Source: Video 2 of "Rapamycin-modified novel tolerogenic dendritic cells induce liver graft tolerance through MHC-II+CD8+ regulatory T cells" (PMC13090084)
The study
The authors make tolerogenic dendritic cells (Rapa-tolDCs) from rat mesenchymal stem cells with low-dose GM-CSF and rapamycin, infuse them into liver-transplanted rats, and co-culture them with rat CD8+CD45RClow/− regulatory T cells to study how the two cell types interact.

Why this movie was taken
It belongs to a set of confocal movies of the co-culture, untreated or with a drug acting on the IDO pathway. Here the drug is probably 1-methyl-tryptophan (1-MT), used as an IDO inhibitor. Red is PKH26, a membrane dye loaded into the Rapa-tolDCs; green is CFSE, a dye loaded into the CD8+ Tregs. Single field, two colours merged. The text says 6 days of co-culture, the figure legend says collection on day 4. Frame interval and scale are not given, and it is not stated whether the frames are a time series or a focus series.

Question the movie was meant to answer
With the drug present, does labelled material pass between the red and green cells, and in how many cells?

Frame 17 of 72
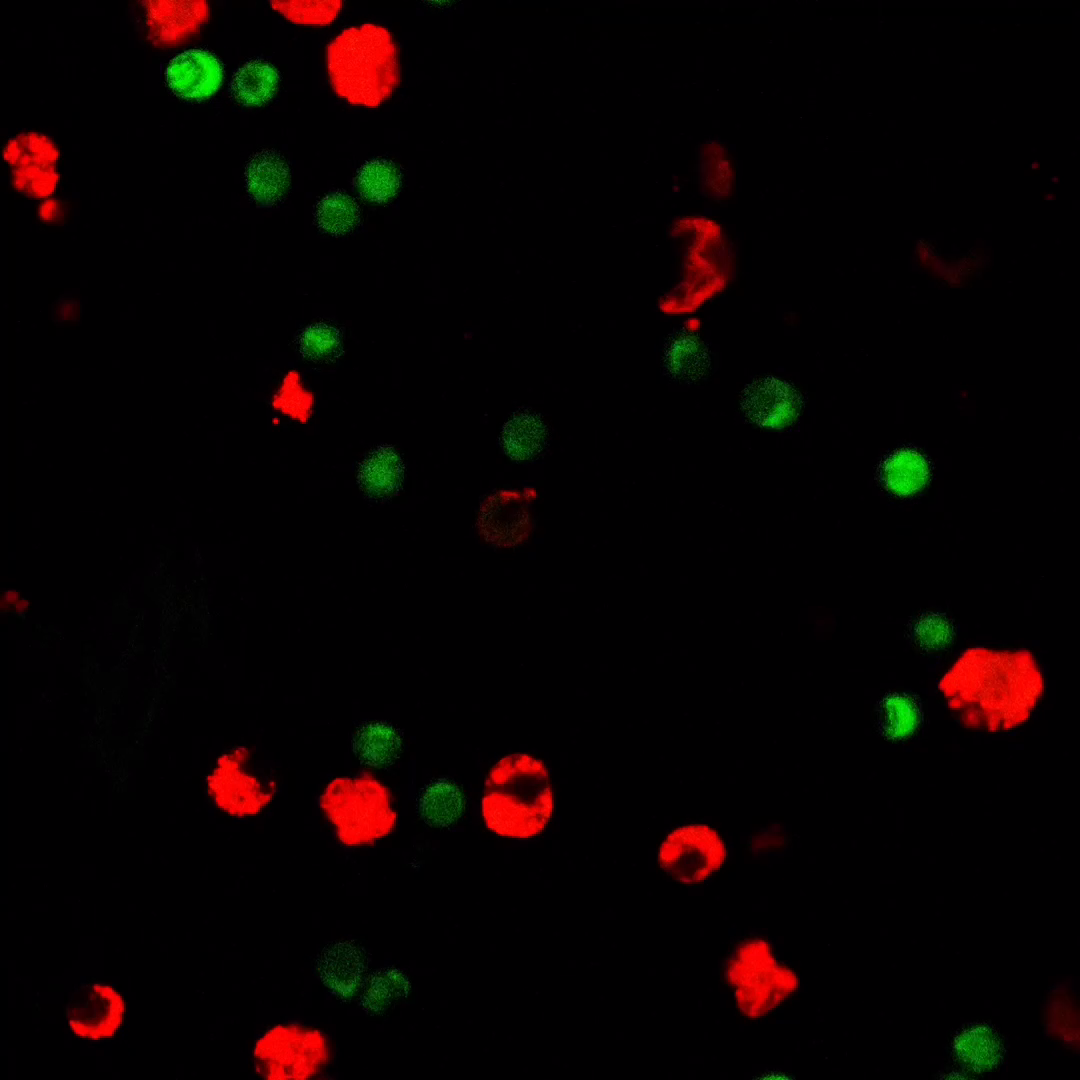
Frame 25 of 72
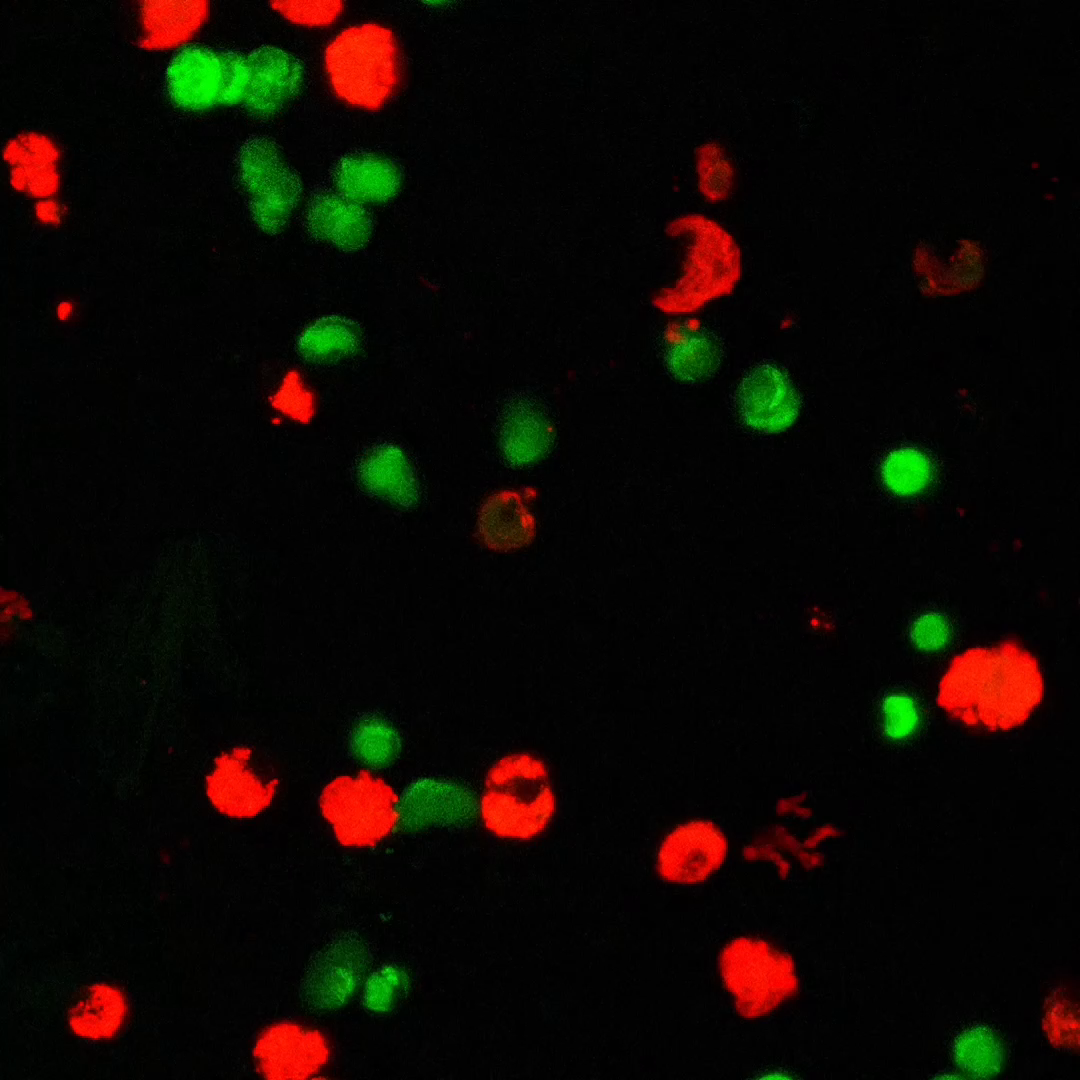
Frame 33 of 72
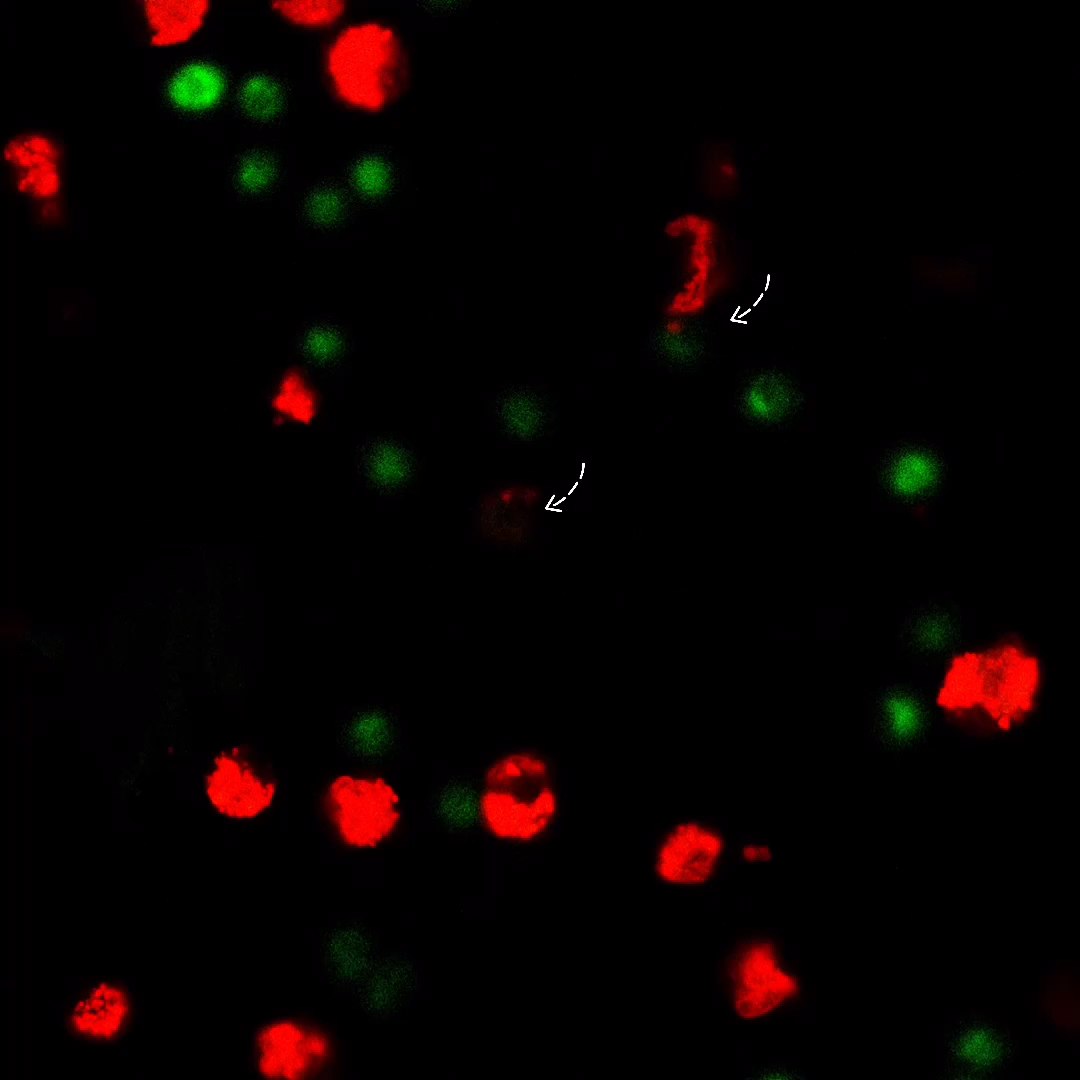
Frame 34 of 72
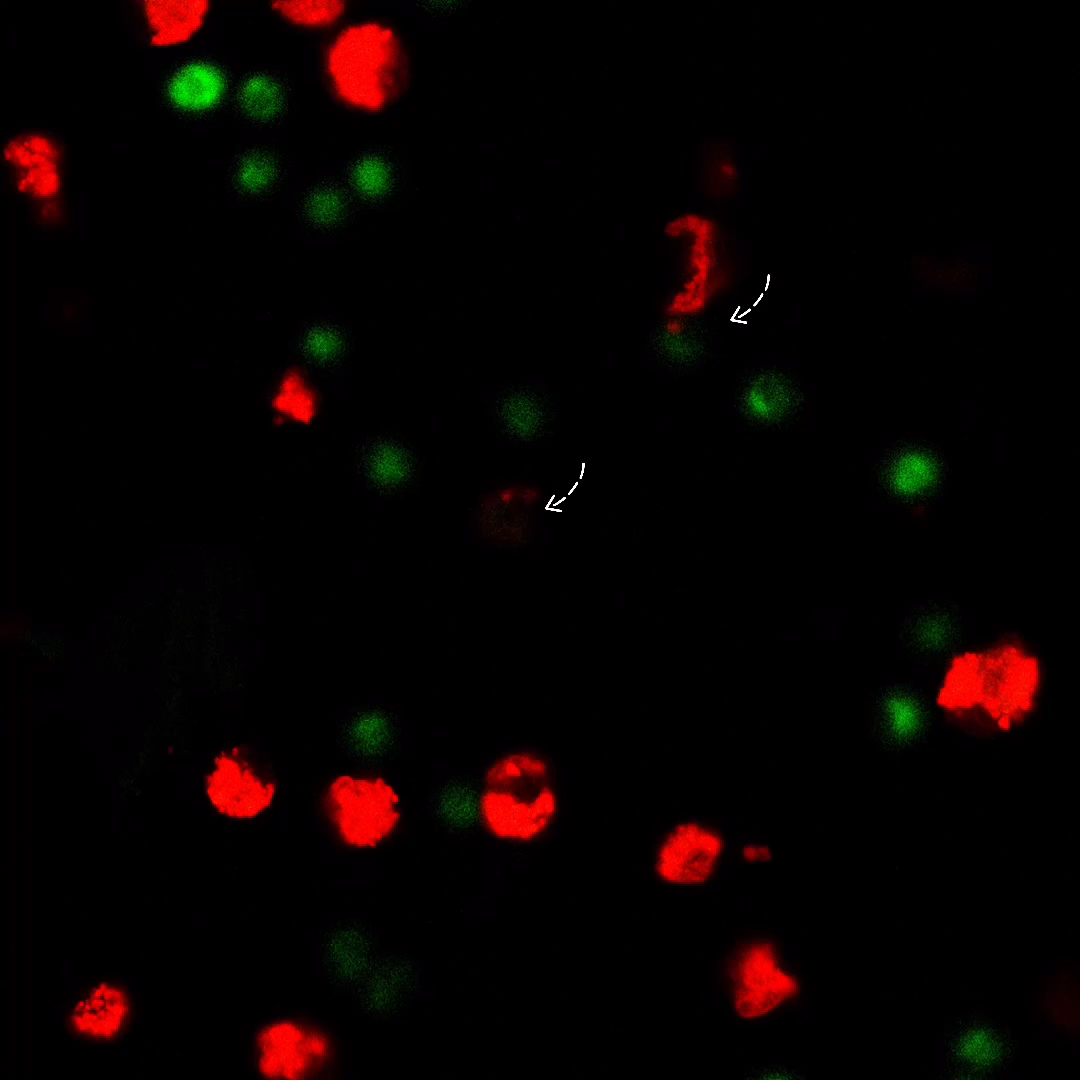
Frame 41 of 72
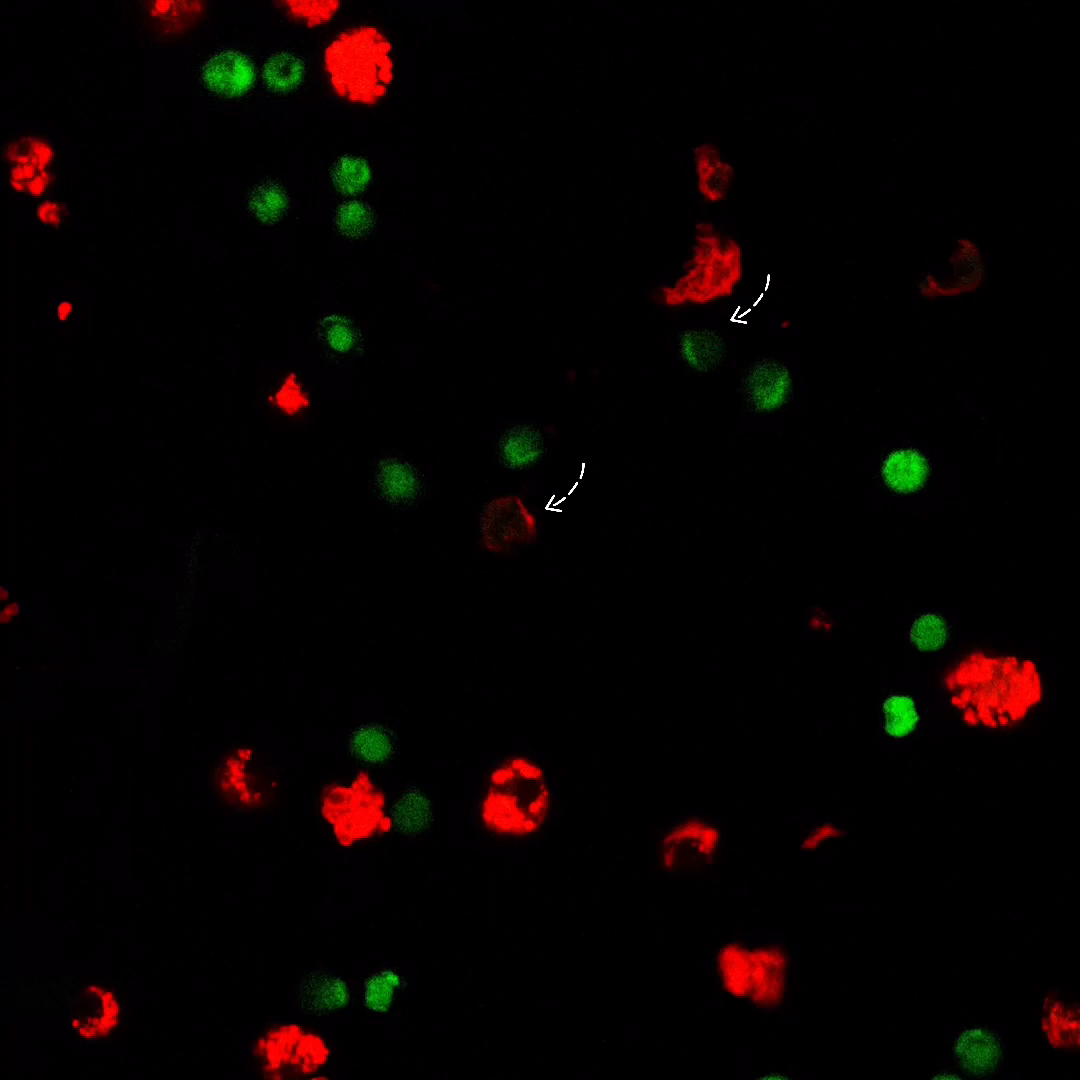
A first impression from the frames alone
The PKH26 body on the marked Treg may be gained or lost over time, not only hidden by depth. Seen: Treg positions place the separate image (65-72) beside the frame 33 end of the inferred sweep (1, 41, 9, 49, 17, 57, 33). The Treg above the thin-rimmed cell steps away from it through 9, 17, 57 and 33 and is farther still at 65. The left cell of the lowest Treg pair and the left cell of the upper trio also continue their shifts. The views with a PKH26 body at or beside the marked Treg (17, 57, 33, 65) then form one unbroken block, and those without it (1, 41, 9, 49) form the other. Within the sweep, time and depth cannot be separated. The 65 view, however, shows dendritic-cell outlines and a small free PKH26 particle typical of the 9/41/49 depths, where the body was absent, yet it has a body. Inference: the Treg acquired or lost a PKH26-bearing body between the two halves of the series. The direction of time is unknown, so capture and release are equally allowed. This would turn a static overlap into a candidate transfer event under the drug.

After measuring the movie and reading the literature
Red fragment moved beside Treg; capture not shown
A small red dendritic-cell-dye fragment beside one green regulatory T cell probably shifted while the microscope stepped through depth, but these pictures cannot show whether the T cell picked it up, lost it or carried it all along.

What is missing comes first: the file has no time stamps or z positions, the red body cannot be identified from plane to plane, and the whole Treg was never imaged twice. The claim that this Treg gained or lost a body therefore remains untested, and it rests on one cell in one movie.

The file is a slideshow of nine stills. Seven are planes of one focus series; the image at 25-32 is their maximum projection and needs every one. The image at 65-72 is outside it. The first reader's order, 1-41-9-49-17-57-33-65, is the best path. Ten of twelve Tregs in 65 lie nearer their 33 than their 1 position, one nearly tied; but 33 is the clear nearest plane for only five, and the marked Treg has jumped 44 px the other way. Red outlines place 65 near mid-depth in 6 of 14 windows, the rest scattering. So cells moved, and depth and time are only partly separable.

The red body is real. Planes 1, 41, 9 and 49 have none within 36 px of the Treg; 17, 57, 33 and 65 do. In 17 it lies outside the Treg, in 57 and 65 it overlaps the green rim. It is the only one of twelve tracked Tregs with such a body; an eleventh-hour check found strong red by one other, which sits beside large dendritic cells.

The best evidence for movement is axial. The frame-17 body is bright in one plane (219) and near absent in its neighbours (4 and 12). Only 2 of 14 compact red objects here, and 0 of 32 in Video 3, span a single plane. The other one is an irregular fragment that may itself be moving or merely branched, so this supports motion without proving it. The body in 57 and 33 has an ordinary spread, which speaks for a second, stationary body.

Capture or release does not follow. The body-free planes show only part of the Treg, and the remaining cap was imaged only in planes with a body. A body already attached and carried round by a rolling Treg would look the same; in 65 the CFSE crescent points elsewhere. Neither bleaching nor file order gives time's direction.

The paper reports static red fragments on Tregs and 1-2 dual-coloured cells per field with 1-MT; Figure 7, Figure 8 and the supplements give no time course. Membrane transfer from dendritic cells to CD8 T cells is well known, and PKH26 can form particles by itself. Image facts confirmed; mobility about 70%; gain or loss 15-20%. A timed z-series is needed.

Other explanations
1. Pure depth with several stationary bodies (about 20%). For: a z-stack always gives unbroken blocks; the projection shows more than one spot; the body in 57/33 has a normal axial spread (neighbour ratio 0.64), as a stationary one would. Against: frame-17 body in one plane only; body in 65 at roughly matched depth. 2. Capture (about 8%) or release (about 8%). For: outside the Treg in 17 (green 3), overlapping its rim in 57 and 65 (green 35, 63). Against: n=1, direction unknown, identity not tracked, whole Treg never sampled twice; green totals give no bleaching clock. 3. Dendritic-cell process cut across: the tip changes shape and in 65 touches the Treg, but the red component is separate in 17, 57 and 65. 4. PKH26 aggregate or debris as the identity of the body: not excluded; free red particles are present. 5. Splice or display artefact: excluded for the seven planes by the projection test; intensities are saturated 8-bit video. Caveat on the control: the other single-plane object may be a branched fragment cut at different depths rather than a moving one, so it does not by itself prove that single-plane means motion.

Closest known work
Nearest opened: PMC13090084 (source): PKH26 fragments on CD8 Tregs, fewer with 1-MT; static. PMC5501581 (passages read): CD8 T cells in stable contact with dendritic cells acquire membrane fragments and MHC-II patches; mouse, antigen-specific, no IDO inhibitor. PMC3575485 (passages read): MHC-II on mouse CD8 T cells comes from dendritic cells by trogocytosis. PMC13183572 (passages read): same Treg subset in rat liver transplantation, trogocytosis not tested; cites Zhao 2025, Mol Immunol, plasmacytoid dendritic cells to the same Tregs (not opened). PMC12087298 (passages read): PKH26 forms non-specific particles. PMC3852262 (abstract only): Foxp3+ Tregs show higher trogocytosis. One search on IDO inhibitor and trogocytosis found nothing relevant. Left as new: only that one body at one contact probably shifts between planes.

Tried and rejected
Bleaching as a clock: green totals of still cells in 65 equal mid-depth planes. File order as time: files are shuffled relative to the best path. CFSE crescent to follow rotation: asymmetry in 57 and 33 too weak (0.7, 0.4 px). Exact plane for 65: matches scatter. First axial count (44 detections in the main movie, 141 in Video 3) counted the same objects repeatedly and included image edges; in that version 1 of 141 in Video 3 was below 0.1. Replaced by unique objects: 14 and 32. Video 3 as a repeat: none.

